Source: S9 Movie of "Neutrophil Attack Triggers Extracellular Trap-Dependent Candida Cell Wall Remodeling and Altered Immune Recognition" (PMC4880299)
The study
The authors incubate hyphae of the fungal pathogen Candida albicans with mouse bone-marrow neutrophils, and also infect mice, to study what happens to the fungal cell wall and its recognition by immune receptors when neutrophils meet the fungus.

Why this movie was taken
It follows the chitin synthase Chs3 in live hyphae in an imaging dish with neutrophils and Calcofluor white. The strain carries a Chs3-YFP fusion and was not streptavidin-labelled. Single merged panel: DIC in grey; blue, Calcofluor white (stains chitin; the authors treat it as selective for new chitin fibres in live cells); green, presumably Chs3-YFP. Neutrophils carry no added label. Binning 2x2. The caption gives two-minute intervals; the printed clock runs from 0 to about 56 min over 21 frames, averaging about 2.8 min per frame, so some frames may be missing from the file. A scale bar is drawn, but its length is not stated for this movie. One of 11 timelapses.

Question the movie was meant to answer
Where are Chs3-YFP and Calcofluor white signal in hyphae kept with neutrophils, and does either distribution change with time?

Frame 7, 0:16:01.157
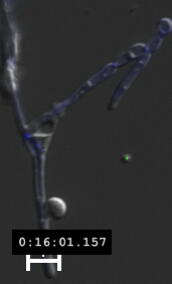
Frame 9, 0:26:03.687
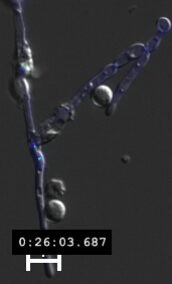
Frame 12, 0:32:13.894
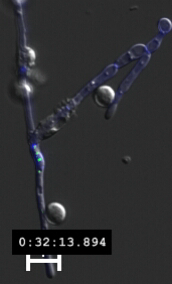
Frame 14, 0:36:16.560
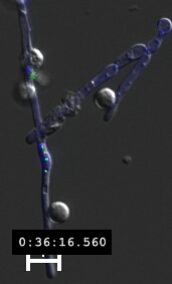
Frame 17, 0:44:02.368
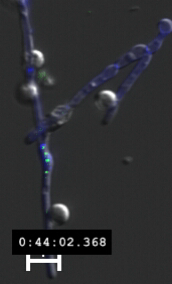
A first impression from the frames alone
A Chs3-YFP and chitin patch forms on the flank of an old hypha where a neutrophil bent it. Frames: a second Calcofluor patch appears beside the gripping neutrophil at 8 min, fills the kink by 20 min, and contains discrete Chs3-YFP puncta from 26 to 56 min. Walls elsewhere brighten less (about 2.5-fold against about 4-fold here). Established: in undisturbed hyphae Chs3 and new chitin are mainly at tips and septa. Inference: local attack, bending or both redirect the synthase to a subapical wall. Only one site shows this clearly, and there is no neutrophil-free hypha.

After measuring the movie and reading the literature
Neutrophil-held hypha gains local chitin and synthase spots
At one site where a neutrophil had gripped a Candida hypha beside a likely cross-wall, chitin stain about doubled relative to the neighbouring wall and spots in the channel for a chitin-making enzyme appeared there, as the source paper already reports for this movie; that bending caused it is untested.

What cannot be tested here comes first: there is no untagged strain and no neutrophil-free Chs3-YFP movie, and Chs3-YFP can be followed at only one clear site. At that site (1 of 1) the observation holds; its timing and proposed cause need correcting.

Fungal walls are normally built at hyphal tips and septa. At the start a neutrophil already lies along the main hypha beside a bright, septum-like Calcofluor spot; it then stretches as a web to a second hypha and leaves this stretch by about 20-26 min. The stretch just past the spot is already about twice as bright in Calcofluor as the next part of the same hypha. That ratio is flat to 12 min, rises from 16 min, and levels off at about double its starting value by 20-26 min, whichever of five boxes is used. All walls brighten, so most of the later rise is general dye uptake.

Green is absent at the site through frame 8, even in sharp frames, and appears at 26 min as spots that keep their places for 30 min. The order of chitin and synthase is not firm: other boxes put much of the chitin step at 20-26 min, and the green display appears clipped. The channel is also unspecific: debris and a round cell-like body are green, and the last two frames show green over a branch and the field.

Bending as cause is weakened, not excluded. The kink was 18 degrees at the start, 26 at most, and 14 later. In S5/S6 a hypha bent 48 degrees shows only a septum-like bar. In S10 a patch grows beside a septum while the bend stays within 4-9 degrees, although its ratio to the tip wall falls, so S10 is not a clean repeat. Attachment is not obviously sufficient: the branch wrapped by a neutrophil gains no Calcofluor relative to its free part, though the cell may block dye.

The source paper uses this movie for the main point, recruitment of Chs3-YFP to sites of chitin deposition after neutrophil attack. It supplies neutrophil-free, chs3-mutant and UV-inactivated comparisons, and Fig 6E shows similar puncta at +40 min, some away from the bright Calcofluor end. Bending was not found in its text; macrophage folding near septa with altered chitin exposure is published separately. The finding is genuine but already the source paper's own result. Seen: a local chitin gain and spots in the same place. Untested: that the neutrophil, or the bend, caused them.

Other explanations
1) Bending is the main trigger (about 5%). For: patch at the kink; 18 to 26 degrees precedes the step; the Fig 6E hypha also has its patch near a curved end. Against: kink present at frame 1; S6 hypha bends 48 degrees, later 23-29, with no wall patch in 1 of 1 field (other strain, small crop); in S10 the patch grows while bend is only 4-9 degrees without a trend.
2) Green spots are autofluorescence of damaged fungus (about 25%). For: round cell, debris and late branch turn green. Against: discrete, fixed spots for 30 min, like those in Fig 6E. No untagged control.
3) General dye uptake, focus or thickness as the whole account (under 10%). Other walls do rise 2.7-fold, but the within-hypha ratio about doubles and holds in sharp and soft frames.
4) Septum maturation (about 10-15%). For: adjoins a septum-like spot; weak patch from frame 1. Against: extends about 20 px beyond the spot as a full-width patch.
5) Attachment alone always suffices: counted against, 0 of 1 for the wrapped branch, wrapped/distal Calcofluor 0.88 to a transient 1.2, then 0.52, though the covering cell may shield dye.

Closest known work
Nearest: PMC4880299 (source, opened in passages, with figures): same finding, same movie. Left as new: only that this site sits beside a septum-like spot at a kink, and its frame timing.
PMC8053999 (opened in passages): macrophages fold hyphae, often at septa; chitin and beta-glucan more exposed at fractured folded septa. Differs: macrophages, WGA exposure, no Chs3.
PMC11482207 (opened in passages): more chitin in hyphae inside macrophages. Differs: internalised, whole filament, no Chs3.
PMC6426607 (opened in passages): Chs3-GFP in intracellular puncta, likely chitosomes, polarised to tips. Differs: no immune cells.
PMC4557417 (opened in passages): states Chs3 makes most wall chitin and the division-site ring. Differs: about Chs2/Chs8, no attack.

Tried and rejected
Dye rise alone: rejected by within-hypha ratios, 5 of 5 box choices. Focus: sharp frames 4, 6 and 8 lack spots, soft frames 10 and 17-19 keep them. Patch starting at 8 min: rejected, ratio flat to 12 min. Chitin clearly preceding Chs3 (my first draft): withdrawn, since other boxes put much of the step at 20-26 min, when green also appears, and Fig 6E does not show that order. S10 as a plain repeat (first draft): narrowed to equivocal. Upper bright spot as a second site: Calcofluor 36 to 184 with green from 26 min, not counted as it was out of focus early and lies between cells. Late branch green as Chs3: rejected, background green rises too. Automatic angle above the spot failed (jumped to the branch) and was not used.

